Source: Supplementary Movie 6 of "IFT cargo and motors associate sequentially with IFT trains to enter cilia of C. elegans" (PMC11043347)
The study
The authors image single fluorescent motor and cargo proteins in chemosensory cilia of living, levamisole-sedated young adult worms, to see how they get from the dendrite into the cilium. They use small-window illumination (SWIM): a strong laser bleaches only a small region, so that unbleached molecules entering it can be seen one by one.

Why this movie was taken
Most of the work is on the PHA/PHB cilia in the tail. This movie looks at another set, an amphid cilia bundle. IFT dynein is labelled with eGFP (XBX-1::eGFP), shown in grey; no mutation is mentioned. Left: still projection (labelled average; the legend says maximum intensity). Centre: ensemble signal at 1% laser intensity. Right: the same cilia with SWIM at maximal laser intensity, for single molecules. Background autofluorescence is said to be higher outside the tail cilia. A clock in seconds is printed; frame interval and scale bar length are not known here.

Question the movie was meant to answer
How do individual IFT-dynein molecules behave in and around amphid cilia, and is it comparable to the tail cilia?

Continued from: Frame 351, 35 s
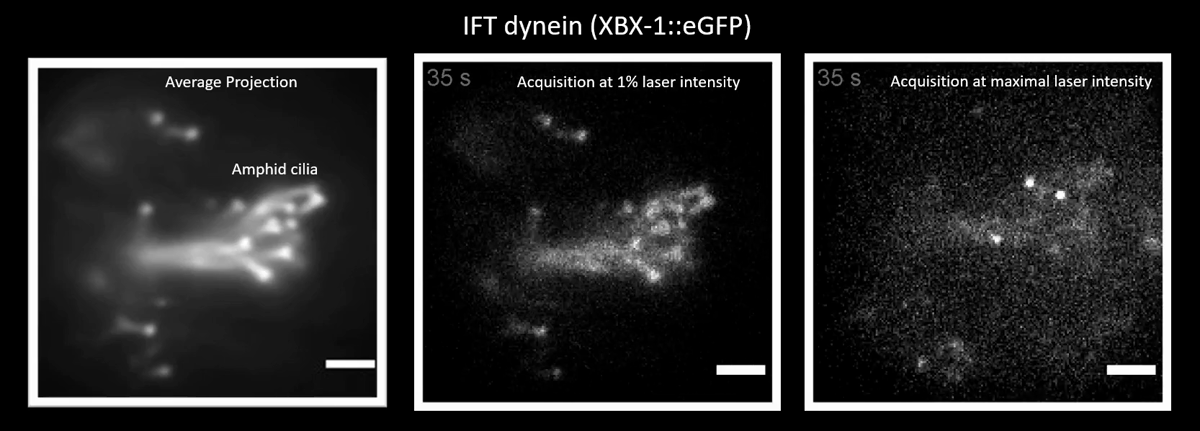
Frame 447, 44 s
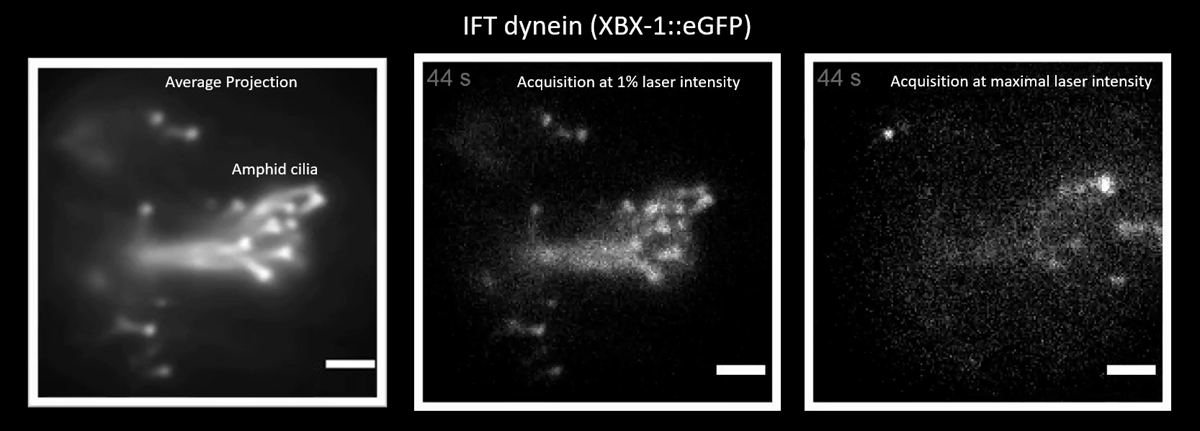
IFT dynein moves dendrite-ward in the shaft and then gathers at the outermost amphid base and along the cilium next to it. Under maximal laser, the shaft spot seen at 35 s slides back toward the bases within a second, at about 1 µm/s if the scale bar is 2 µm, a short retrograde run. The two base spots hold their places and go out over the next 1–2 s.

The outermost base lights by 38 s and by 39 s a row of discrete spots runs nose-ward from it, probably several motors spread through the base and proximal cilium. The row does not advance as a train; its nose-ward end instead creeps toward the base by 43 s, at about 0.25 µm/s, which could be slow retrograde movement or turnover within the row. The base is still bright at 44 s, fitting repeated filling of one dynein-holding site.

Another base keeps its spot from 39 to about 43 s and loses it by 44 s, probably a held motor that bleached or left. Near an isolated cilium at 37 s, a spot shifts nose-ward too fast for IFT and then stays for about a second, as diffusion and capture would look. Signal on the dendritic side at 44 s may be incoming dynein, but no approach is visible. The bright spot far nose-ward beside the bundle matches no low-laser base. Low-laser dynein keeps its base pool.

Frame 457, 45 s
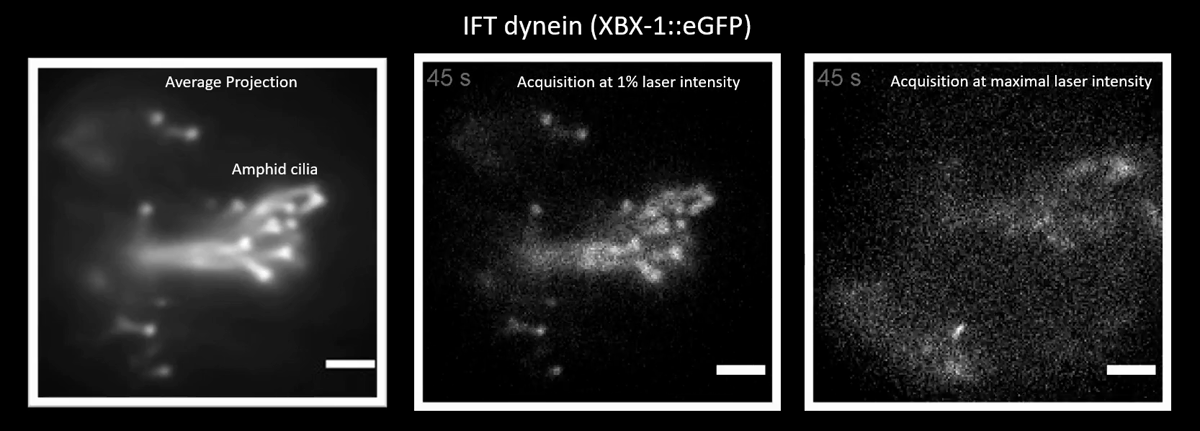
IFT dynein lights the base of an isolated head cilium as the worm's head moves. Under maximal laser, a compact spot appears abruptly there before the nose glow fully returns. Relative to low laser, it and the outermost amphid base are displaced almost equally, so this is probably dynein at a real ciliary base, newly captured or brought into focus. The spot then stretches along its own path, oblique to nearby isolated cilia, as the bundle shifts too; motion blur explains this better than an IFT run.

The outermost amphid base dims while dynein still traces the adjoining cilium as puncta, then as a thin arc. Because the dimming comes as the head starts to shift, blur or defocus is at least as likely as bleaching or departure, and no direction of movement can be read.

Dendritic dynein breaks into several spots that shift away from the bases, which fits diffusion or tissue deformation better than steady delivery. The unassigned nose-ward spot vanishes while the amphid bases stay sharp, so bleaching or escape is likelier than defocus. Low-laser dynein keeps its pattern.

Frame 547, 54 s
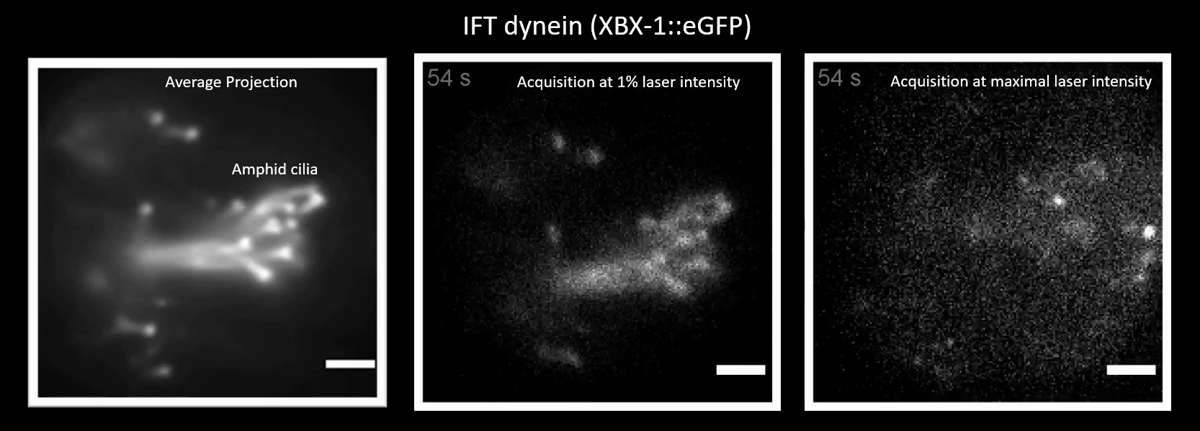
IFT dynein makes a short retrograde run in the amphid shaft and is later held at one inner base. Under maximal laser, a shaft spot moves toward the bases from 49.6 to 50.4 s, about 1 µm in less than a second if the scale bar is 2 µm, while neighbouring base signal stays put. Dynein is probably the working motor here. By 53 s a compact spot appears at an inner base known from low laser and holds its place at 54 s, probably a captured motor.

The outermost base is bright again from 45 s to about 49 s, so the dimming at 45 s was blur rather than loss. The isolated-cilium streak likewise becomes one compact spot once the head steadies, which supports motion blur. It stays lit to about 49 s and then flickers at the same place to about 52 s, as held dynein that blinks or is replaced would.

Bright dendritic signal keeps changing form from 48 to 54 s, sometimes elongated. Dynein being delivered along a dendrite is likely, but I cannot link its arrival to the captured spot.

Low-laser dynein keeps its base pool until the head rotates at 54 s. A faint bead between the paired isolated spots at 47 s may be an IFT train, direction unresolved.

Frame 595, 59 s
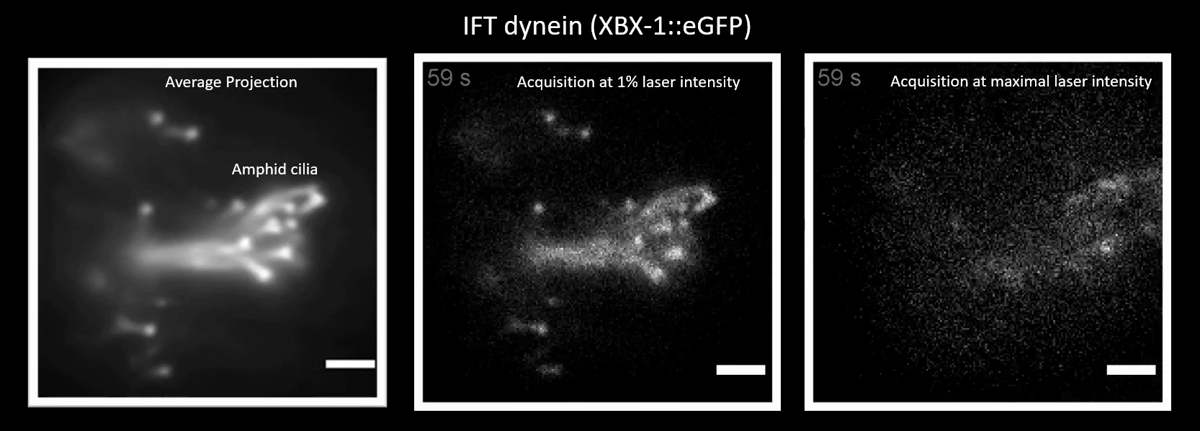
IFT dynein runs outward along the amphid shaft while bases and isolated cilia keep being relit. Under maximal laser, a spot near the start of the shaft moves nose-ward from 55 to 56.5 s and then stops, covering about 1.7 µm at roughly 1.1 µm/s if the scale bar is 2 µm. This is faster than the runs near the bases, as expected where OSM-3 takes over from kinesin-II (PMC5331336); which kinesin carries it is not shown.

The inner-base spot of 54 s fades by 55 s. A bright spot appears abruptly at 55 s near an isolated base and is still compact at 56 s, with its neighbour of the pair. By 57 s both are faint while amphid spots stay visible, so bleaching, departure or blinking is likelier than defocus. An outer amphid base holds a spot from late 57 to 58 s, probably a newly held motor. Dendritic dynein stays bright and keeps changing form until 58 s, as a mobile supply would; its loss at 59 s coincides with a head shift.

Low-laser dynein resharpens with its base pool intact. In the paired isolated cilium a first bead fades at 57 s as a second appears beside the dendritic-side base and then drifts nose-ward to 59 s. Successive anterograde trains leaving the base explain this better than one bead moving back.

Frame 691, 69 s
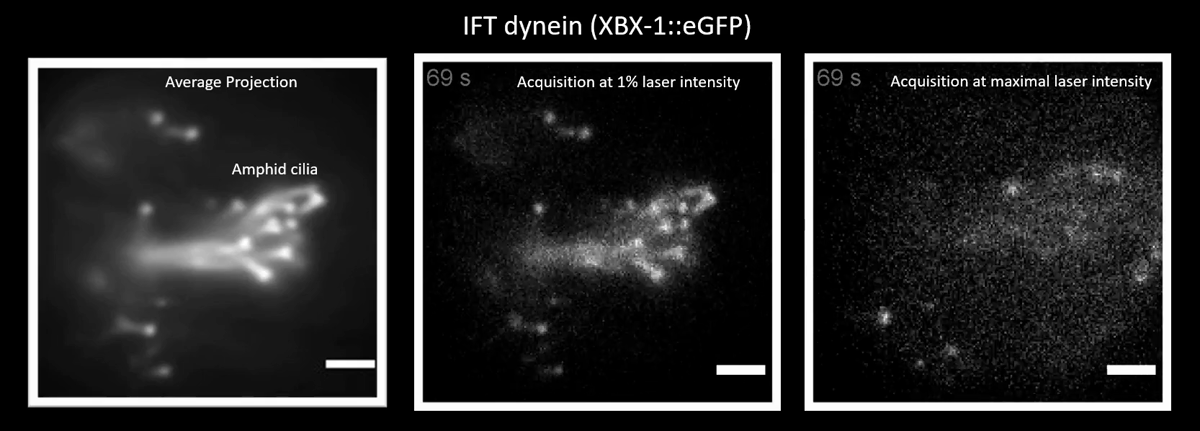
IFT dynein runs in opposite directions along the outer amphid cilia within a few seconds. Under maximal laser, a spot leaves the neighbourhood of the most nose-ward base on that flank at about 62.5 s and travels dendrite-ward to 64.3 s, at about 1 µm/s if the scale bar is 2 µm. It then halts about 1 µm short of the outermost base and stays there until about 66 s. This is retrograde transport with a pause near the base, dynein probably being the working motor. From about 65 to 67 s another spot in the same group of cilia moves the other way at about 0.6 µm/s, an anterograde run with dynein as cargo. The two may lie in neighbouring cilia.

The most nose-ward base itself, which I saw light up at 35 s, is soft at 62 s, compact from 63 to 66 s, dim at 67 s and visible again at 69 s. It stays in place while these spots pass, so dynein is held there; fresh filling and refocusing both remain possible.

Dendritic signals recur at 65–69 s without a traceable approach. At 69 s dynein probably marks an isolated base again, although the brightest spot nearby lies nose-ward of any clear low-laser base.

At low laser the base pool persists while trains stream nose-ward along the shaft at about 1 µm/s, faster than beside the bases.

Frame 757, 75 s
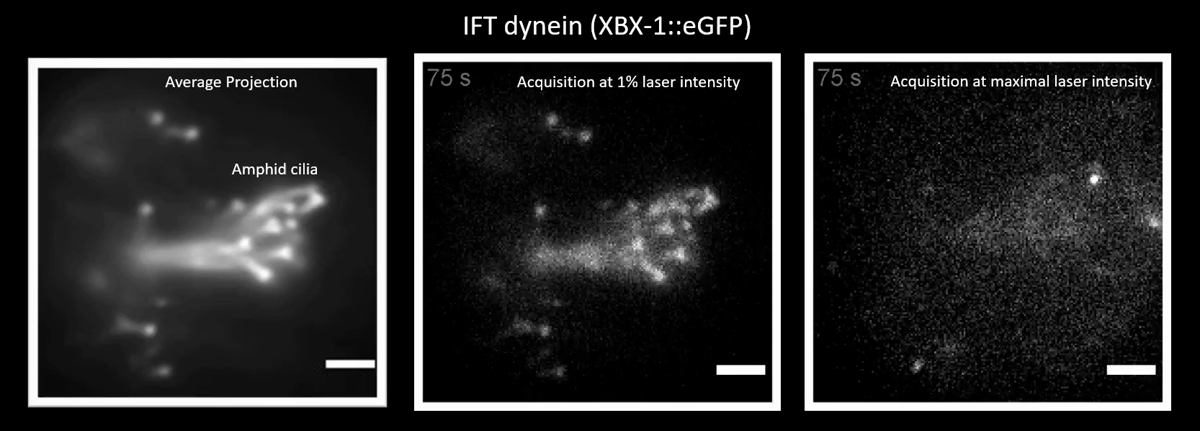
IFT dynein sits at the outermost amphid base while the head lies unusually still. Under maximal laser, this base and a spot near the isolated cilia keep nearly the same separation from 71 to 75 s. Dynein at the base is dim at 71–72 s, bright and compact at 73 s, then drops out briefly twice and returns each time by 75 s. Each return is at the same place, to within about 0.05 µm if the scale bar is 2 µm, and at the same brightness. The first appearance is probably a motor being captured. The brief gaps look more like eGFP blinking in one held motor, or a few, than repeated loss and replacement, although rebinding at one site cannot be excluded. Refocusing is unlikely with so little movement.

The isolated spot is brightest at 71 s, then weaker but fixed. It lies nose-ward of a base faintly visible at 75 s, so dynein is probably held in a cilium there.

Dendritic signals keep changing position. One at 70 s may lie slightly closer to the bases at 71 s, but cannot be followed to the base, and I see no directed run under maximal laser. Low-laser dynein shifts with the head at 72 s and returns, its base pool intact.

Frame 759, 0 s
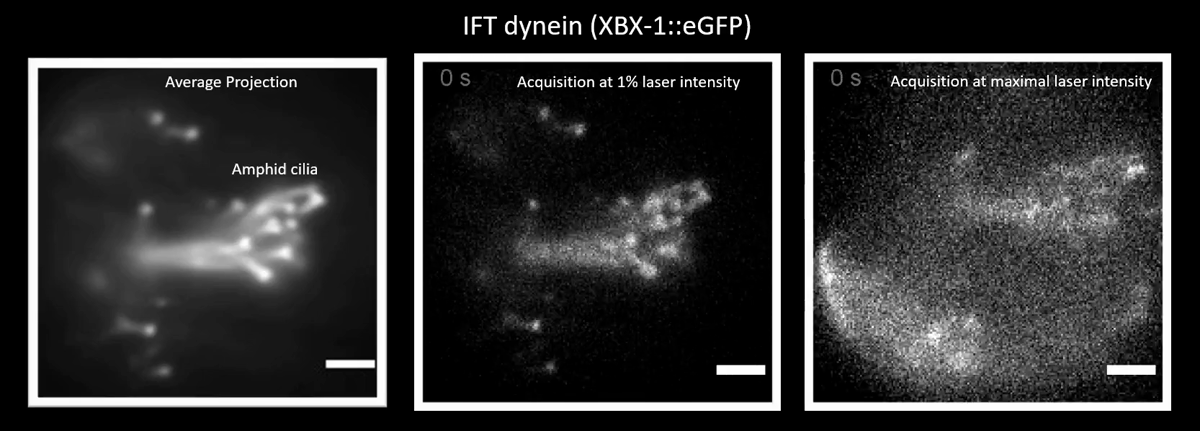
The clock has returned to 0 s and the opening view is back, so the movie has restarted. The IFT dynein has not recovered within a second, and no motor can be followed across the join.

The join does set start beside end. Under maximal laser, dynein at first outlines the shaft, many amphid bases and a spot beside the shaft, probably an isolated cilium's base. By 75 s only a faint haze remains, with one compact spot at an outer base and a few elsewhere; the bundle's signal above background has roughly halved. Bleaching of the resident pool explains this best, because at low laser dynein is as bright at 75 s as at 0 s. The late spots are therefore probably motors supplied from unexposed dendrite and held at bases, although blinking survivors remain possible.

The nose glow is also gone at 75 s; bleaching may add to the head tilt I blamed earlier. With so few labelled motors left, any that move can be told apart from their neighbours, which the crowded opening view did not allow.

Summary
The amphid's sensory neurons send dendrites to the nose, where their cilia pack into a shared channel. IFT dynein rides outward as cargo on kinesin-driven trains, then powers the return. At low laser intensity, XBX-1::eGFP stayed concentrated at staggered ciliary bases through 75 s with no net loss, while faint trains left those bases. Taking the scale bar as 2 µm, as in the paper's tail movie, trains moved nose-ward at about 0.4 µm/s beside the bases and about 1 µm/s in the shaft. That fits a handover from kinesin-II to OSM-3, though no kinesin is labelled.

Under maximal laser, the bundle's signal roughly halved as eGFP bleached, leaving spots that can be followed. Anterograde runs at about 0.5–0.7 µm/s entered outer cilia at 7–9, 16–18, 30–33 and 65–67 s, with a faster one in the shaft at 55–56.5 s. Retrograde runs at roughly 1 µm/s occurred at 31–33, 35, 50 and 62.5–64 s. Other spots were held at bases for seconds, and dendritic-side spots changed position erratically. Head movement caused the streaks at 9 and 45 s. The return to 0 s is a restart.

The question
Individual spots, probably single dynein motors or a few, behave in three ways: mobile and irregular on the dendritic side, held at or just beyond a base, and moving directedly inside the cilium. The clearest entry is at 29–33 s, when a spot waited about a second near the outermost base and then moved inward. One dendritic spot approached a base at 30–32 s and seemed to be captured, with one jump in its track. I followed no single motor through all three stages. Diffusion followed by capture is likely but was not measured here; elsewhere IFT dynein was found to diffuse along tail-neuron dendrites (PMC11970479).

The behaviour is comparable in kind to the tail cilia: in the paper's tail movie, dynein also pauses at bases and makes runs of around 1 µm/s. Earlier tail work likewise found directed, diffusive and stationary single dyneins (PMC5331336). Pause times and frequencies cannot be compared from one moving head with overlapping cilia.

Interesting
Motors set off from, or halted at, a place about 1 µm nose-ward of the outermost base (7, 30 and 64–66 s). This may be a transition-zone checkpoint, or simply a neighbouring base. Confidence is moderate that the place recurs, low for its identity. A transition-zone marker would settle it.

At 73–75 s the outermost base switched off and on at the same place and brightness. This looks more like eGFP blinking than exchange, so counting flickers as binding events would overestimate turnover. Confidence is moderate. A photostable dye or binding-time statistics would test it.

A pair of spots beside the bundle recurred at fixed spacing throughout. One matches an isolated ciliary base, and the other has a low-laser counterpart only when the head tilts. Both are probably dynein held in head cilia rather than autofluorescence. An axoneme marker and unlabelled worms would confirm this.

Dendritic signals were sometimes brighter and broader than base spots (24–29 and 48–58 s). Dynein may arrive in groups as well as singly, but overlapping motors or tilt are alternatives. Confidence is low. Bleaching-step counts and a vesicle marker would help.

